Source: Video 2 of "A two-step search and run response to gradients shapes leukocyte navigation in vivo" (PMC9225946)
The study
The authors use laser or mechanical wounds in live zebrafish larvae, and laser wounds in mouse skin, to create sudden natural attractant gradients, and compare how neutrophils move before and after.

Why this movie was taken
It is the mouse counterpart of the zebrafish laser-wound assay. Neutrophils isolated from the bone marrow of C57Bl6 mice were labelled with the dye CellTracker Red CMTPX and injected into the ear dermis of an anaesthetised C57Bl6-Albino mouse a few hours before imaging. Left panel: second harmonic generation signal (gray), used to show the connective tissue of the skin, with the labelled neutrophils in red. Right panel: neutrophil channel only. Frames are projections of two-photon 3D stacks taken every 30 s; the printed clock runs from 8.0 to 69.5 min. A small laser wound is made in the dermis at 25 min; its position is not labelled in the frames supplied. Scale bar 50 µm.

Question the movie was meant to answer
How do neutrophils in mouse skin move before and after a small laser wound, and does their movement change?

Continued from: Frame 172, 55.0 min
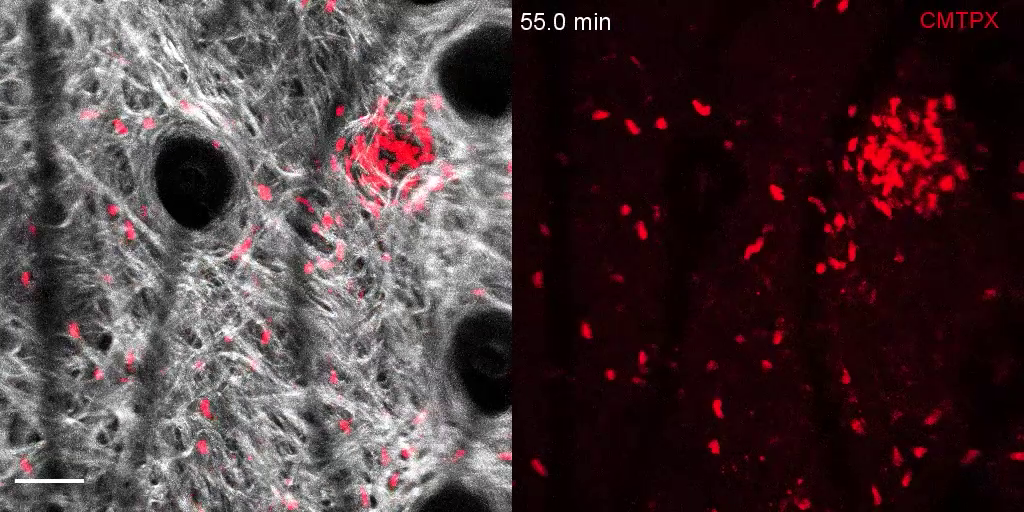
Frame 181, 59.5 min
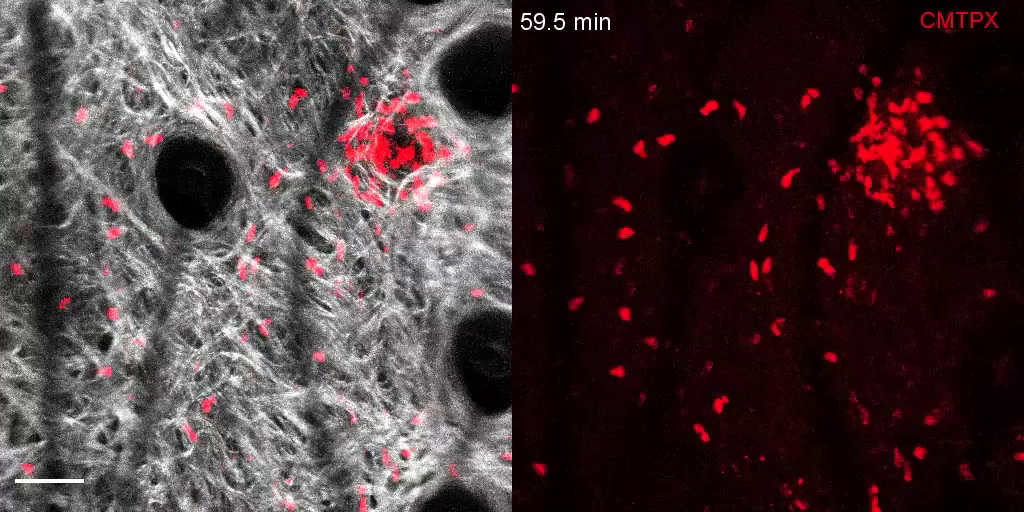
Neutrophil recruitment to the wound continues 30–34 min after injury, now with a few arrivals from above and from the right. One cell from above crawled about 35 µm along the dark band in 2 min (17–18 µm/min), and one from the right closed in by about 30 µm (roughly 15 µm/min). These fast runs resemble the bursts seen before the wound, so they show cells still able to run hard and aim, not a new top speed. The right flank had therefore emptied only temporarily, yet the area covered by cells at the wound has barely grown since 55 min.

The file beside the band has thinned because its leaders finally advanced into the cluster's lower edge. That suits a temporary bottleneck better than a stable LTB4-held group. An upright cell and a nearby pair stayed almost still, so the hold differs between cells. Left of the band, one neutrophil advanced only about 3 µm/min, perhaps because passage there is tight.

Within the cluster, cells keep reshaping and changing places without visibly dispersing, so retention seems to persist. Above the left follicle, one cell stayed put while two moved toward the rim, still showing no wound-directed heading.

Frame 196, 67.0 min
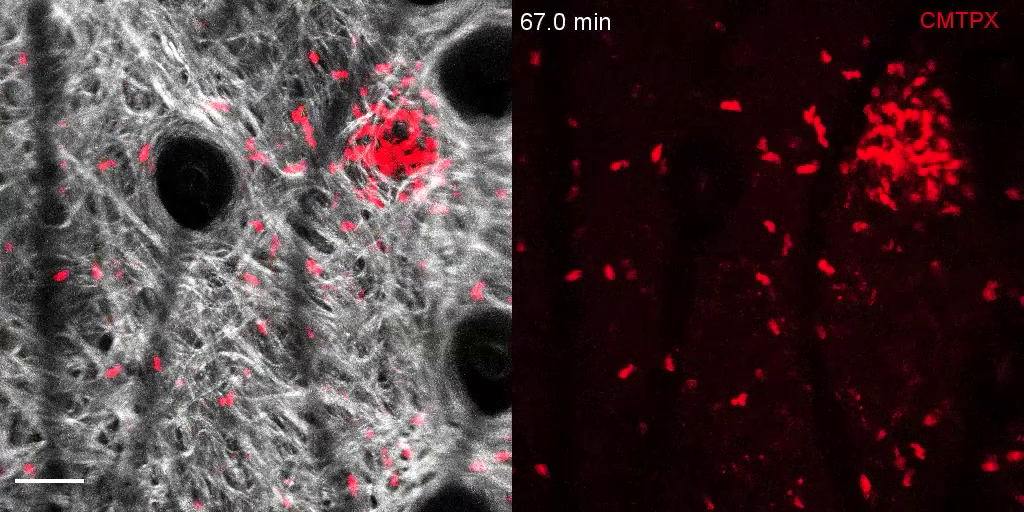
Recruitment to the wound has almost stopped, while neutrophils already there stay put. Between 34 and 42 min after injury the cluster keeps its size, its cells reshaping and swapping places with no visible wave leaving. The wound centre itself is packed with cells; small gaps about 10 µm wide open and close around it, probably just spaces between crowded neighbours. The cells from above did not keep coming; two now linger there.

Many nearby cells hold. One beside the band did not move for 7.5 min, and another left of it stretched toward the wound yet advanced only about 12 µm. A third covered about 15 µm in 1.5 min (10 µm/min), then stalled. The slowing is not confined to the wound's surroundings: cells within 100 µm now typically move under 2 µm/min, and those beyond the left follicle move at about half their pre-wound pace. A fading gradient, receptor desensitisation or tight pores could stall the nearby cells, but a tissue-wide loss of stimulation or of cell fitness would also reach distant ones.

Farther away, two adjacent cells in the lower left dermis diverged, one covering about 54 µm, and others paired at the left follicle's rim. They still show no shared heading, so the response remains local.

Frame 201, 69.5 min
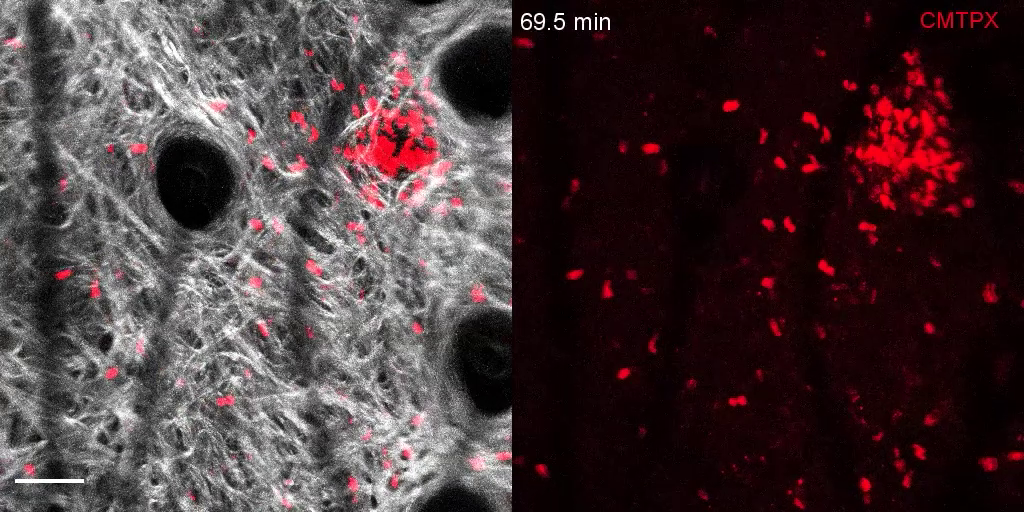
Neutrophils remain held at the wound 42–44.5 min after injury, reshaping and exchanging places rather than dispersing. Gaps in the upper part of the cluster have narrowed as inner cells edge into them, and a few cells now extend the cluster's tip about 8 µm upward; arrivals or crowding could explain that. Collagen signal at the core is down to about a third of its level at wounding, so the packed zone still lies in matrix that looks cleared or shaded.

Recruitment stays weak. One cell above the cluster crept about 8 µm in 1.5 min, then stopped, and the two stretched neighbours beside the band shortened nearly in place. Another below the wound crawled about 14 µm (6 µm/min) until level with a stationary neighbour. In the lower left dermis, a cell moved about 18 µm without turning toward the wound. These cells can still move, but most of the field is now slow, so weaker guidance at the wound cannot be the whole explanation.

Overall, the wound turned independent wandering into local, sustained convergence. Nearby cells turned first and sped up a few minutes later, without exceeding the fastest runs seen before the wound. LTB4 relay and receptor desensitisation remain plausible, but untested here.

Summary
Neutrophils crawl through dermal collagen by polarised, actin-driven motion, and damage cues sensed by their receptors can steer them. From 8 to 24.5 min, transferred neutrophils wandered independently, alternating pauses with runs that reached about 20 µm/min for a couple of minutes, with follicle rims and dark bands bending their paths. At wounding (25 min) about twice as many cells appeared at once, too fast for migration and probably because imaged depth shifted. The first cells headed for the marked wound, between the central dark band and the upper right follicle, by 27.5 min. For about 4 min nearby cells turned inward at only about 5 µm/min; then they ran, and a small group at 32.5 min was a clear cluster by 36 min. Recruitment reached cells about 110–130 µm away by 40–48 min, and the cluster was about 90 µm across by 55 min. Collagen signal at its core, intact until 29.5 min, fell by about 70% as cells packed in. Arrivals nearly ceased after about 60 min, when cells slowed across the whole field, but those at the wound stayed. Cells beyond the left follicle never shared a heading.

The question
Before the wound, neutrophils already moved, but with no common target; afterwards, nearby cells turned toward the wound, converged and stayed. The movie answers clearly that direction changed. Within 45–100 µm of the wound, mean drift toward it rose from about 0 before to 6–7 µm/min at 34–42 min, and nearly nine in ten moving cells then headed within 60° of it, against one in three before. Convergence from all sides, and cells crossing the dark band, argue against fibre guidance alone. It answers only partly whether cells sped up. Typical speed there was about 7 µm/min before, 5 in the first minutes after wounding and 8–9 at 34–42 min: nearby cells accelerated after a delay while distant ones did not, but they did not clearly exceed the pre-wound level. The depth shift means before and after sample somewhat different populations. There is no unwounded control, and host neutrophils are invisible, so the attractant remains unidentified.

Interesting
1. Collagen signal vanished from the wound only after neutrophils gathered, and fibres curved around the cluster (36–69.5 min). The swarm may push fibres aside or digest them; swarms elsewhere displace collagen [PMC11493610]. I am confident of the timing, which argues against direct laser damage, less so of the cause, since packed cells could shade the signal. Wounding skin depleted of neutrophils, or blocking their proteases, would separate these.

2. Neutrophils queued beside the dark band, with leaders stalling while followers caught up (40–59.5 min). This could be a matrix bottleneck or brief LTB4-mediated attraction, though in zebrafish wounds LTB4 synthesis is switched on mainly in cells clustered at the wound core [PMC7372224]. The queue is well supported, its cause uncertain. Transferring LTB4-receptor-deficient cells while mapping pore size in 3D would test both.

3. Recruitment waned as cells slowed everywhere, including far from the wound, a trend that began before wounding. Neutrophils are known to slow as tissue inflammation subsides yet stay responsive to a new laser injury [PMC9038224]; imaging stress or ageing of the transferred cells could do the same. The labelled supply 110–170 µm away also fell by about two thirds. I am sure of the slowing, not its cause. A late second wound would test responsiveness, GRK2-deficient cells would test desensitisation, and imaging an unwounded ear for as long would show whether slowing needs a wound.

